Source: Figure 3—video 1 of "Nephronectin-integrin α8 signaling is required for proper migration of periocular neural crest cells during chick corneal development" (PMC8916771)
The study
The authors ask what nephronectin (Npnt), a secreted extracellular matrix protein, and a candidate receptor, integrin α8β1, do in periocular neural crest cells, which contribute to the cornea of the chick embryo. They use gene knockdown and overexpression in embryos and explants in culture.

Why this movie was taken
It is the no-inhibitor condition of an explant assay; a companion movie has an α8β1 peptide inhibitor added. Periocular mesenchyme next to the presumptive cornea was dissected from embryonic day 4 chick eyes, cut into pieces of about 120 × 120 µm and placed on a slide coated with poly-D-lysine and then recombinant Npnt. Single panel: bright-field (grey) overlaid with Hoechst, which labels all nuclei (blue). Laser scanning microscope, one image every 3 min 27 s; the printed clock (h:min:s) runs from 02:00:00 to 17:28:03. What time zero marks is not stated. No scale bar.

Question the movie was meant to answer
How do the explant and its cells behave on an Npnt-coated surface over time?

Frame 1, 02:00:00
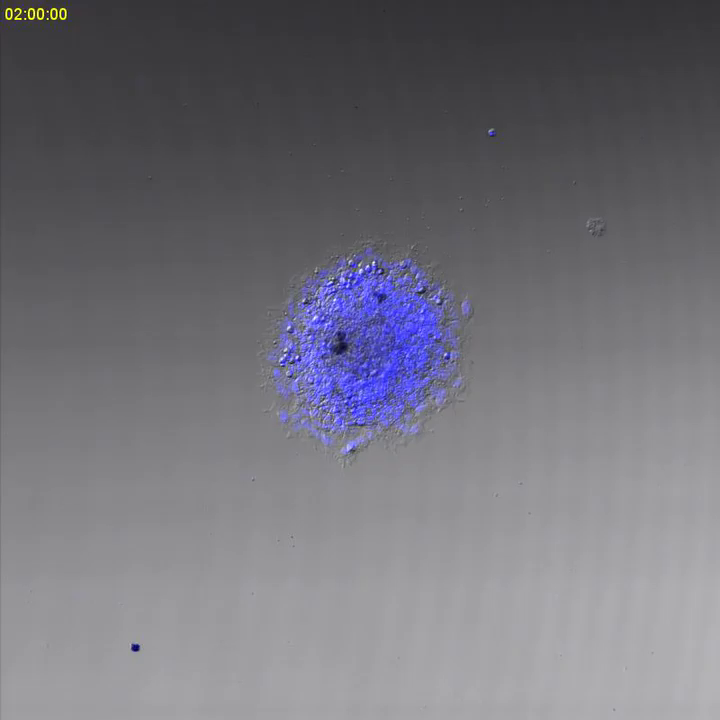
The explant is a piece of periocular mesenchyme, neural crest-derived cells that in the embryo migrate between the lens and the surface ectoderm to build the corneal endothelium and stromal keratocytes. Such cells advance by extending actin-driven protrusions, gripping matrix through integrins and pulling themselves forward. Nephronectin is a secreted matrix protein carrying an RGD motif, and in other tissues it is a ligand of integrin α8β1. The assay asks whether cells given Npnt underfoot will adhere, spread and leave the explant; poly-D-lysine beneath it could also support some charge-based attachment, so this movie alone cannot assign the grip to α8β1.

The tissue has already attached and begun to spread. Hoechst-labelled nuclei are crowded into a nearly round mass, but its rim is thinning into a single layer where nuclei are separately visible, and fine, ragged protrusions reach past them onto bare substrate on all sides. One or two cells at the edge look nearly free, yet no stream of migrants has formed. Rounded, refractile cells on the margin are probably loosely attached, dying or dividing. The dark clumps may be pigmented cells carried over in dissection. Hoechst marks every nucleus, so it cannot confirm neural crest identity.

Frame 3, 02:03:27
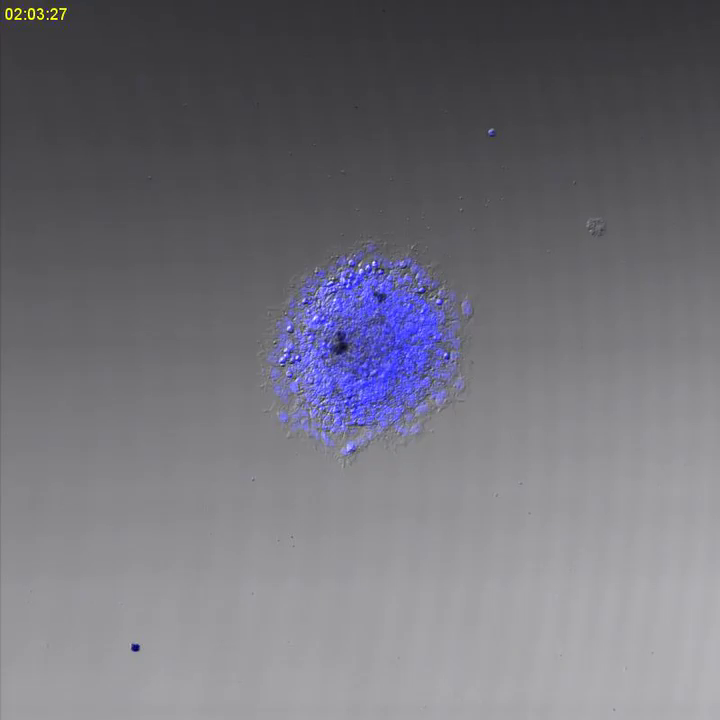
The cells give no sign of movement yet, and none can be inferred: the explant at 02:03:27 is to all appearances the 02:00:00 image repeated under an advanced clock. No protrusion, rounded cell or patch of tissue texture differs. The persistence of the rim protrusions and of the nearly free cells is therefore not evidence that the attachment is stable.

Mesenchymal cells commonly crawl at tens of micrometres per hour, so one interval would allow only a micrometre or two of travel in any case. Protrusions, however, normally remodel within minutes, and none is renewed here, which fits a repeated image better than a resting rim. The state of the rounded marginal cells, and whether the rim is advancing, remain open.

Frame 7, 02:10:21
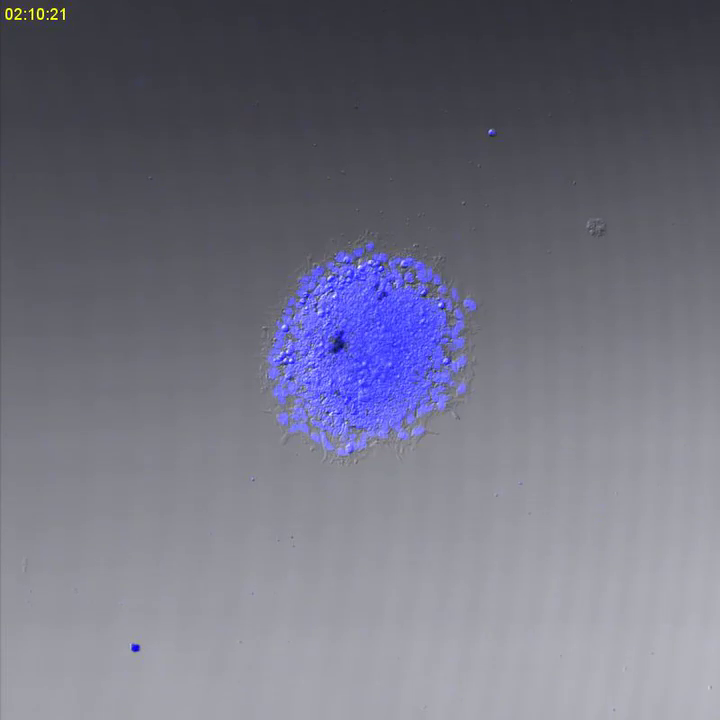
The rim cells are probing the coated substrate more than they are travelling over it. Slender processes along the lower and lower-right margin stand out longer and more distinctly by 02:10:21, probably actin-driven extensions testing for matrix grip, although sharper focus may exaggerate the difference. The nearly free cell at the right edge shifts outward by only a fraction of its nuclear width and keeps its place beside the mass. No cell has clearly left, and the core stays packed, so spreading remains a slow loosening of the rim.

The sudden Hoechst rise is not a cellular response: it comes in one step at 02:06:54, with isolated bodies and the cell-free background brightening too, as a detection or display change would produce. It does reveal a nearly continuous border of separate nuclei with gaps between them, supporting a single-layered rim. The refractile marginal cells remain rounded.

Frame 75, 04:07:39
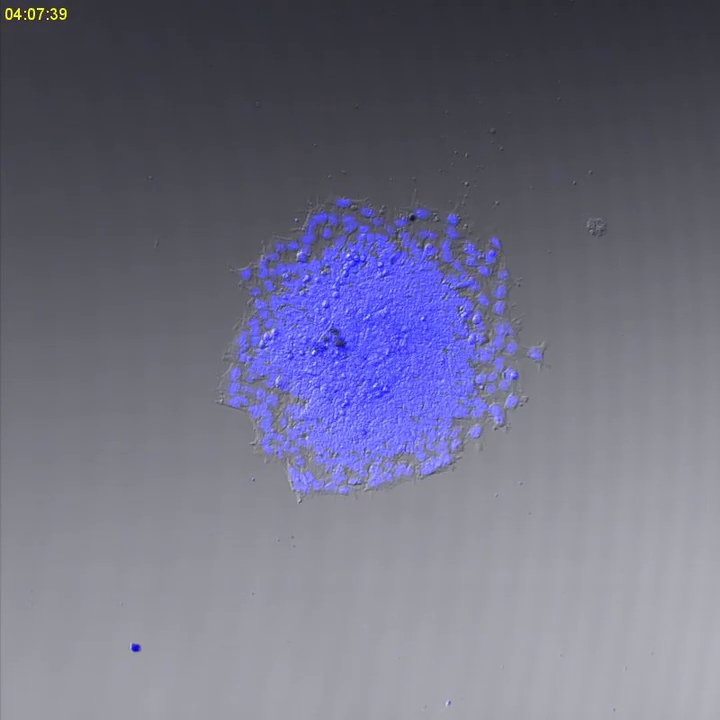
The explant is now spreading outward on all sides. The nuclear field widens by about 40% in two hours, roughly doubling the area covered, and the rim advances steadily by a few nuclear diameters. That is too fast for proliferation to be the main cause. Cells are instead crawling out of the pile while the dense core broadens and probably flattens. Fitting this, the dark clump loosens into pieces, and a small dark body is carried from the upper mass to the margin, perhaps on or inside a moving cell.

Most cells advance as a loose collective, with gaps between neighbours but processes apparently touching. One stellate cell stands clear of the right margin by 04:07:39. Along the lower edge, ragged protrusions give way to a smooth arc ending in a pointed corner, suggesting a shared lamella under actomyosin tension between firm adhesions. Sustained traction on the coating is now evident, though its receptor is not.

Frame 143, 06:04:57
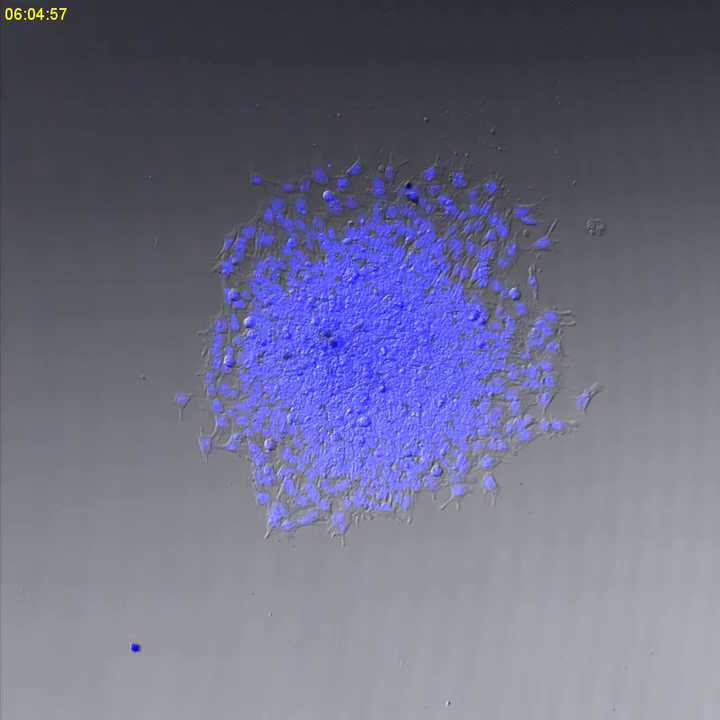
The explant is shifting from a spreading sheet toward dispersal by individual cells. Its nuclear field widens by about another fifth, with the rim advancing roughly three nuclear diameters at a fairly steady pace. Marginal cells are now more widely spaced, stellate or spindle-shaped, with processes directed mostly outward. Neural crest cells elsewhere repolarise away from neighbours on contact (contact inhibition of locomotion), which probably biases this movement toward free substrate.

One cell separates from the left margin by about 05:27 and stays just ahead of it. On the right, a cell sends out a long process and then its nucleus follows, as expected when a leading adhesion bears traction. The smooth lower edge persists until about 05:47, then breaks into separate cells, so the shared tension I proposed was temporary at best.

Farther in, gaps open around elongated cells at the edge of the core, which probably keeps supplying the rim. The central dark clump shrinks and fragments as cells rearrange. More rounded cells stand out within the spreading layer, but whether they are dividing or poorly attached is unresolved.

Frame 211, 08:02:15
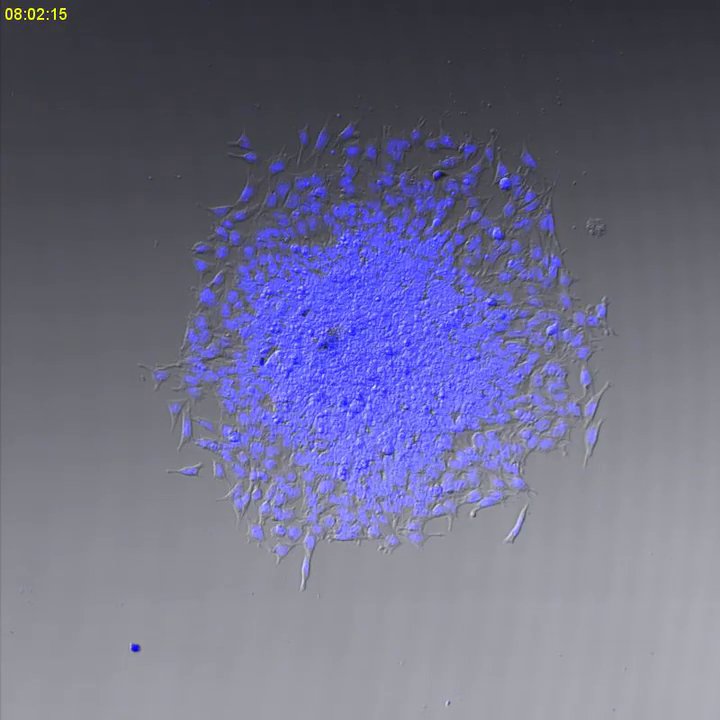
The periocular cells are still migrating out of the explant, now by two modes at once. The rim advances about one and a half to three nuclear diameters, most on the right and upper-right flanks and least on the left, and its cells become more widely spaced. At the lower margin, two spindle-shaped cells pull ahead between about 07:24 and 08:02, probably polarised toward free substrate. Beside them, cells joined along smooth, concave edges suggest that tensed shared borders can re-form, so dispersal is less complete than I implied.

Leading cells are not all persistent. The right-hand pioneer stalls after about 06:46 and neighbours catch up, while several elongated cells there lie along the margin rather than pointing outward.

A local gap opens between the core's upper-left shoulder and the layer outside it by about 07:07 and is still there at 08:02, probably where separating cells pull away faster than that stretch is resupplied. Elsewhere the packed core goes on broadening, its area rising by roughly a seventh, so it is still spreading as well as feeding the rim. Its central dark clump stays in place. A rounded cell in the upper rim loses its refractile outline by about 06:46, while others appear elsewhere. Rounding may therefore be transient, as in mitosis, but no daughter pair is resolved.

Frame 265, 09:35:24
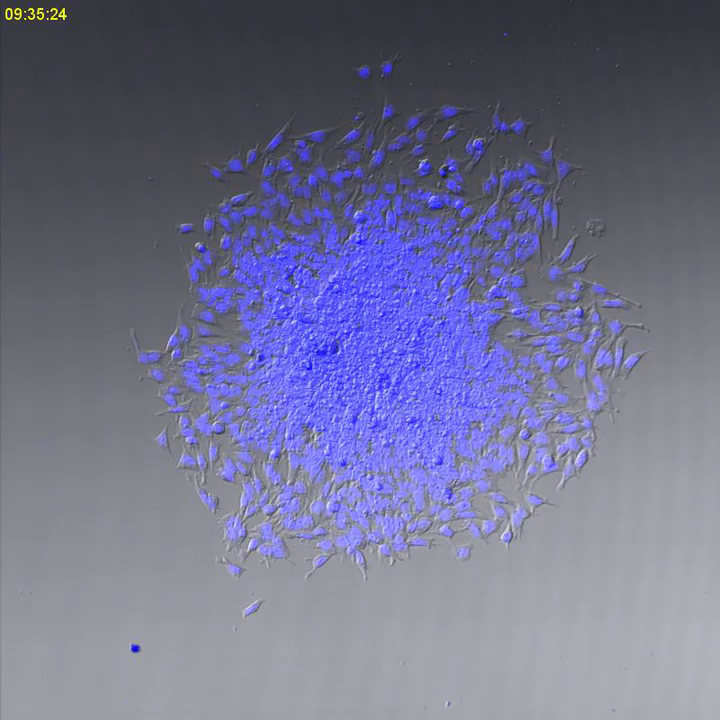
The periocular cells keep dispersing, and some pioneers now break contact completely. The right-flank cells advance about two nuclear diameters, many spindle-shaped and pointing outward. The lower spindle cell retracts its trailing process and is free by 08:50. It then travels mainly along the margin rather than straight out, rounds briefly near 09:25 and stalls. The lower-right leader is reabsorbed into the advancing margin. Freed cells therefore stay motile but can lose direction, consistent with neighbour contact normally orienting them, though one track cannot prove it.

Above the explant, a leading cell emerges from about 08:50 and moves steadily outward, and a second follows it. The follower sits on the margin beside it with a long process pointing outward until 09:25. By 09:28 it has broken free, and by 09:32 it has rounded and moved about one and a half nuclear diameters farther, ending level with the leader. This looks like rear release: when the trailing adhesions let go, tension stored in a stretched cell pulls the body toward its gripping front. The compact pair at 09:35 is thus two recruits from the margin, not daughters of one cell.

The gap at the core's upper-left shoulder refills with separate cells by about 08:33. The core remains a packed reservoir.

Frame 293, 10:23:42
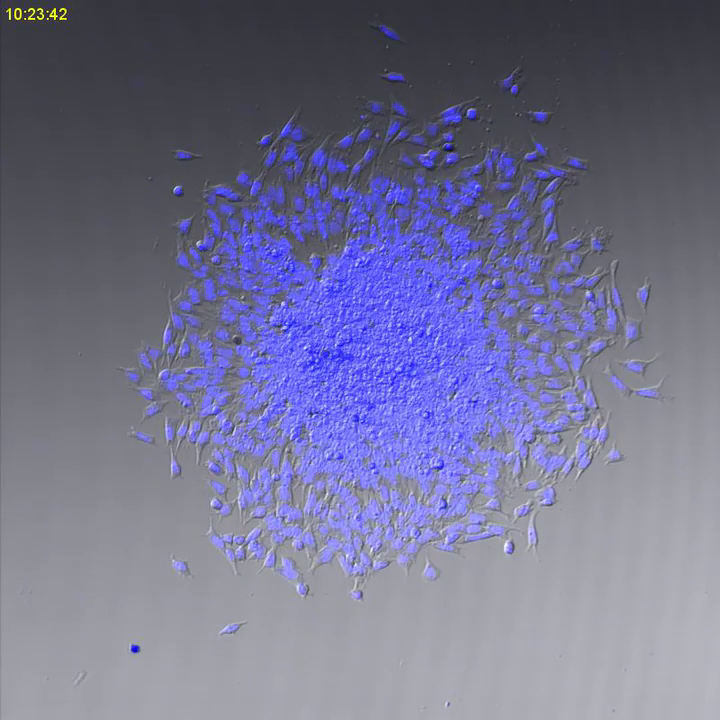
The periocular cells now leave mostly as individuals: cells come free on the upper-left, lower-left and right flanks, while much of the connected margin gains only about a nuclear diameter. The two compact cells above the explant re-spread and diverge: the leader continues outward by about three nuclear diameters, while the follower shifts sideways behind it and then stays near the same place. Rounded cells can thus regain traction within minutes, but two neighbours released from the same margin differ in persistence. A third cell advances behind them from the margin.

The lower free cell moves outward by about two nuclear diameters until about 10:10, then stalls again, so lost direction is not the rule for freed cells; their migration is intermittent.

The core's upper-left edge recedes from about 09:45, leaving a notch crossed by radially stretched cells. Outward traction, cell departure or contraction of a cohesive core could each open it, so the earlier refilling was local and temporary. The core remains packed and continues to border a loosening layer of separate cells.

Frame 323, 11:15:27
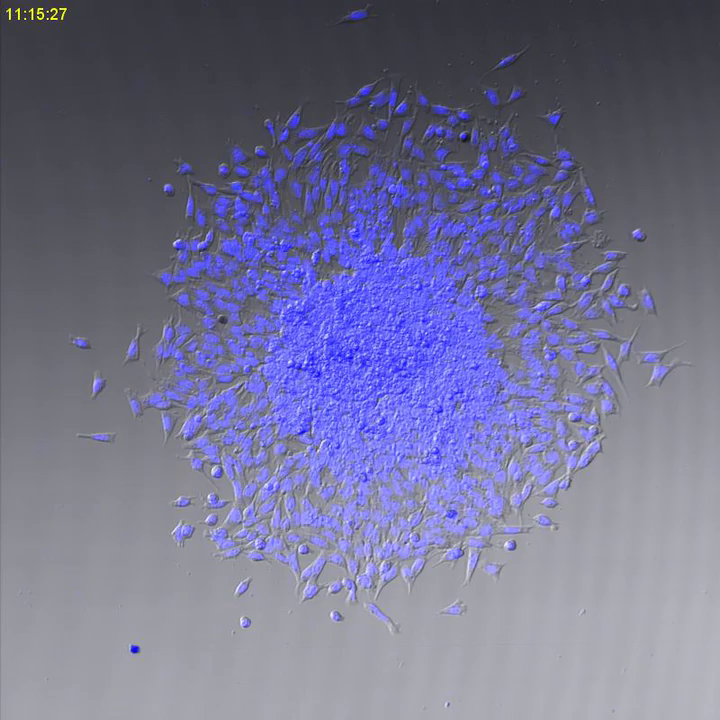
The periocular cells are draining the core while the surrounding single layer expands. Cells join the outgoing layer faster than the pile can hold its width: the packed core shrinks slightly, its edge sharpens, and a fringe of separate cells opens along its right side. Cells leaving the edge probably account for much of this, though contraction of the cohesive centre could contribute. The upper-left notch narrows as neighbouring cells move into it. A dark body in the left layer travels outward by about one nuclear diameter, probably carried by cells.

Dispersal is uneven. On the left, three cells now stand clear, the lead ones having travelled several nuclear diameters outward. New pioneers pull off the lower margin, while the right-flank leaders barely gain ground. The lower free cell rounds by 10:40, shifts slightly toward the explant and then stalls, with no division seen. Above the explant, the leading free cell slows after 10:40; the advancing upper margin apparently overtakes its follower, so release from the group is reversible.

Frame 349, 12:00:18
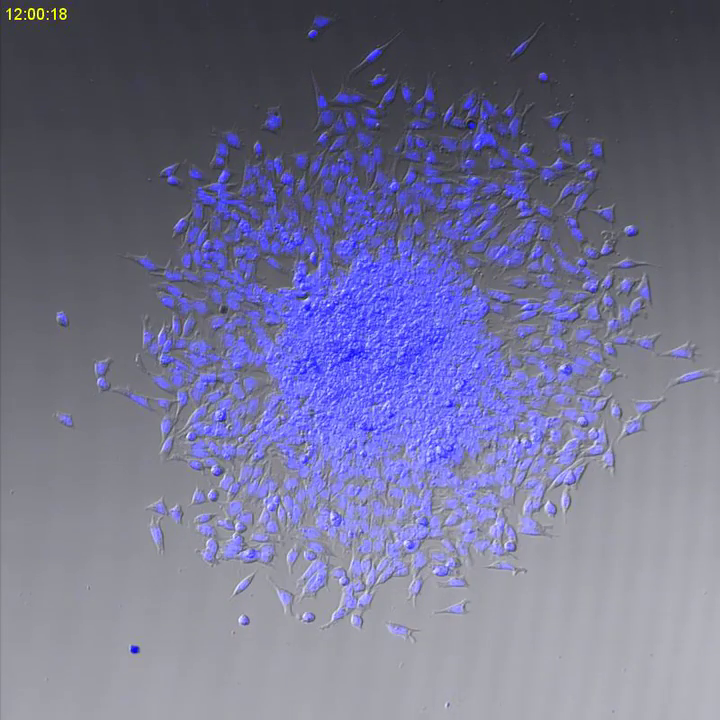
The periocular cells keep dispersing, but the leaders advance in bursts, as expected if each cell must form new adhesions at the front and release its rear. On the left, one free cell barely moves until 11:32, then shifts outward by one to two nuclear diameters, while its neighbour backs toward the explant. The right-flank leaders regain ground, one drawn out into a long spindle, so their earlier stall was a pause. The lower free cell stays rounded in place; even cells that stop are not swept away.

Above the explant, a rounded Hoechst-positive cell travels roughly two to three nuclear diameters within about ten minutes after 11:46 and ends beside the leading free cell. It stays round throughout, so it is probably weakly attached and drifting rather than crawling.

The packed core now shrinks in a step, losing about a sixth of its area by 11:40, mainly from its upper and upper-left edges, and the notch there reopens from about 11:32, bridged by stretched cells. No comparable burst of cells leaves the front in those minutes, so a brief contraction of the cohesive centre, or a tear under outward traction, fits better than departure alone.

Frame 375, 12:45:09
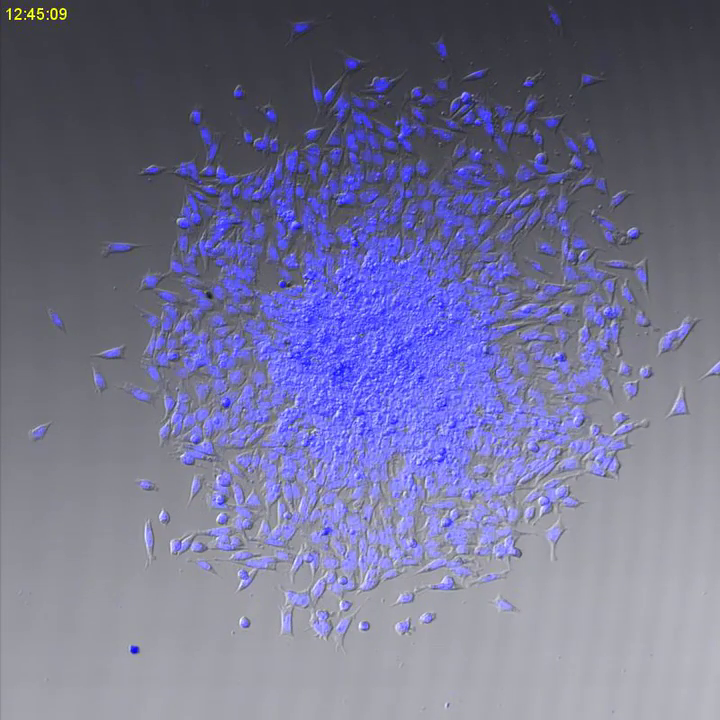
The periocular cells keep dispersing in bursts, and a leader that stops usually spreads and holds its ground, probably because adhesions formed at its front outlast the advance. Above the explant, one spindle cell covers about three nuclear diameters by 12:24 and then stalls. On the right, a leader moves out by 12:17 and then flattens into a triangle in place, while another crawls to the edge of the field. On the left, the lower free cell gains about two nuclear diameters as its upper counterpart barely moves, so nearby cells on the same coating are not in step.

The rounded cell beside the leading free cell moves away toward the upper-left margin, apparently without spreading, which supports weak attachment.

Along the lower margin, many cells lie parallel to the border and others are rounded, so outward polarity is uneven. The notch narrows but remains open and the core's upper edge loosens, while the core regains a little of the area it lost: its contraction was at least partly reversible, and it still holds a large reserve of cells.

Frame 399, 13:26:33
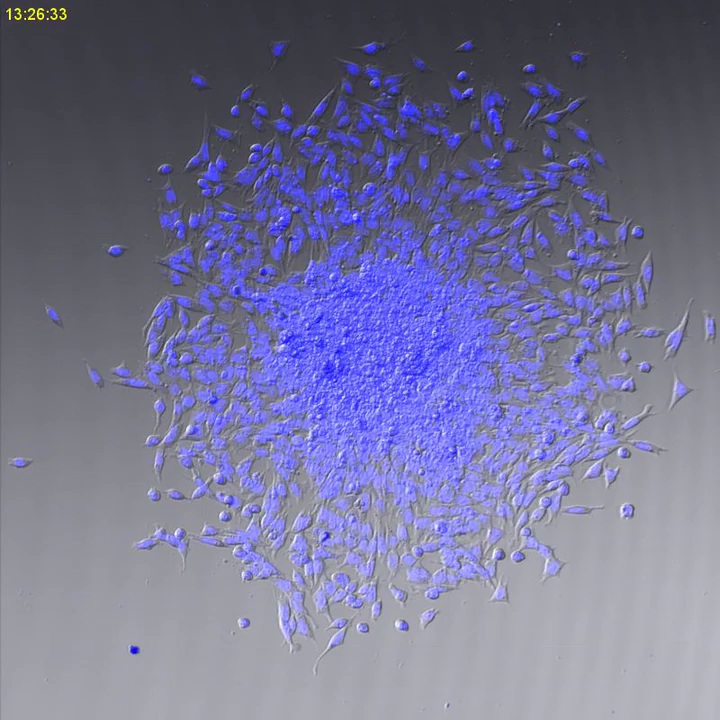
The periocular cells are loosening further, and their movement within the layer runs both ways. Left of the core, two small dark bodies approach each other: the inner one, compact and strongly Hoechst-positive and perhaps a condensed nucleus, moves outward while the outer one moves back toward the core, each by about two nuclear diameters. If cells carry them, the net expansion is the sum of many opposed tracks, so my earlier outward-carried body was not evidence of uniform flow.

Meetings between freed cells are brief. At the upper left, a margin cell breaks off, drifts over to the free rounded cell by 12:59, touches it at about 13:09 and is clear of it by 13:13, then crawls outward; both had spread by then. On the left, a free spindle turns back, meets a process from a margin cell at about 13:06 and is separate again by 13:13. Such quick partings fit contact inhibition of locomotion, although two cases cannot exclude chance.

The lower-left pioneer crawls about two nuclear diameters farther, while the one above it hardly moves. On the right, the triangular leader holds its ground, while the outer cell of the long spindle group pulls off toward the field edge by about 13:13. Stretched cells partly fill the notch. The core barely narrows, and several rounded cells at the lower margin stay put, attached but not migrating.

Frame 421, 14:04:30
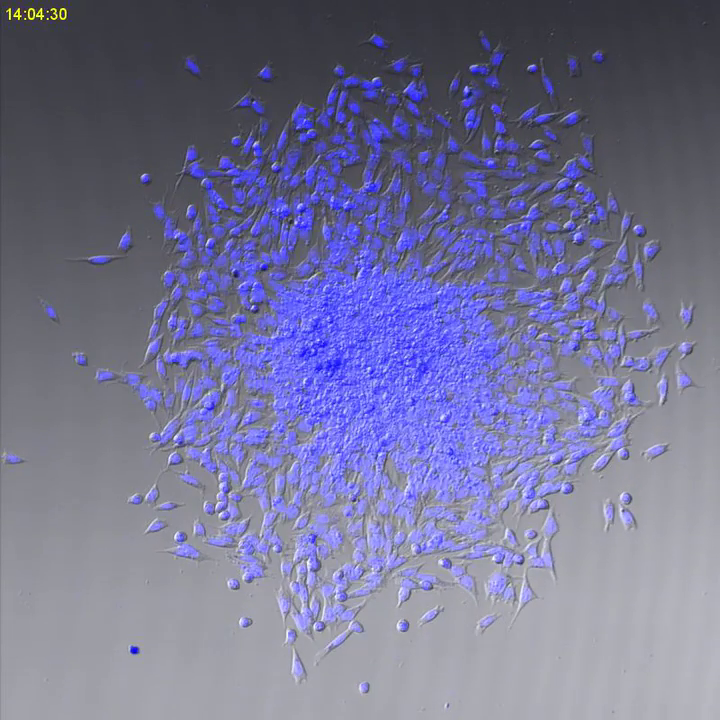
The periocular cells continue to trade places at the front more than they extend it, so the outer layer thins without a matching advance. On the right, the long spindle proves to be two aligned cells: from about 13:47 to 13:54 they slide apart into a short chain, while a margin cell joins the triangular leader. The cell nearest the field edge rounds up and backs toward the margin after 13:54, so adhesions did not secure its advance permanently. One upper pioneer also turns back.

Elsewhere cells gain ground: a left free cell stretches into a long spindle as another follows it off the margin. A lower cell advances mainly by 13:40, then slows.

The isolated rounded cell at lower right becomes a gathering point. A neighbouring spindle crawls up to it by about 13:40, and a second margin cell breaks off, rounds by 13:44 and travels across to them by 13:57. All three are recruits, so the group grows without division, and the first two stay side by side rather than repelling each other. A rounded cell below the explant moves about two nuclear diameters after 13:54, probably drifting on weak attachments.

The core's upper edge recedes by one to two nuclear diameters, bordered by radially stretched cells. Outward departure or core contraction would fit, while its width barely changes.

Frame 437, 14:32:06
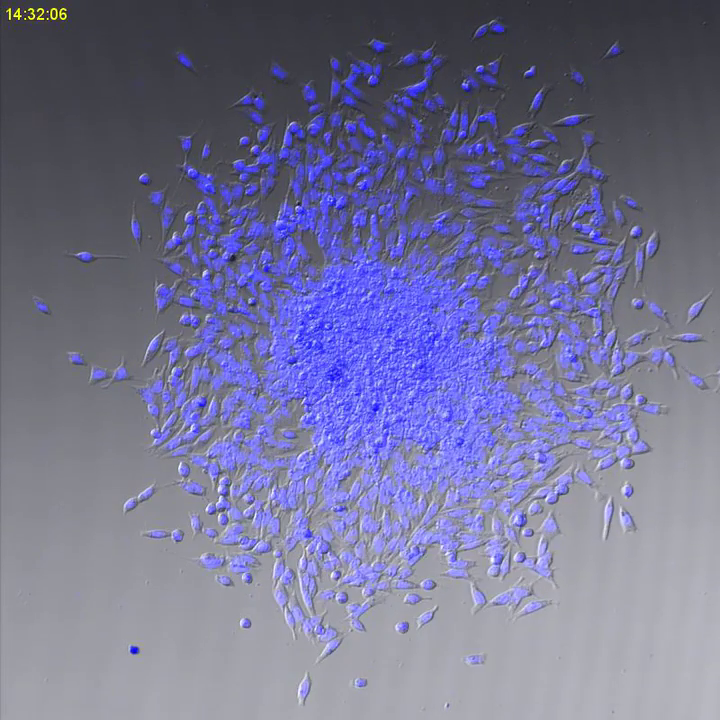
The packed core is now changing shape more than size. Its upper shoulders recede, leaving a domed rather than flat top, and a gap opens at its lower left, while the dark clump becomes more compact and shifts inward. Since its area stays nearly constant, rearrangement within the pile, or local contraction balanced by spreading elsewhere, fits better than a general drawing in. Stretched, largely radial cells in the layer above suggest that outward traction continues.

At the front, the right-hand leaders regain ground, so their retreat was another pause. One far-left cell crawls out of the field by about 14:18. The long left spindle moves its nucleus outward while its inner process trails, as when a cell body is pulled toward a gripping leading end. A lower spindle leaves the margin mainly after 14:18, travelling about two nuclear diameters. In the lower-right trio, the rounded recruit presses against one spindle for about half an hour and puts out short processes at its poles, then stands about a nuclear diameter off by 14:32. It is regaining grip, and contact here is slow to end.

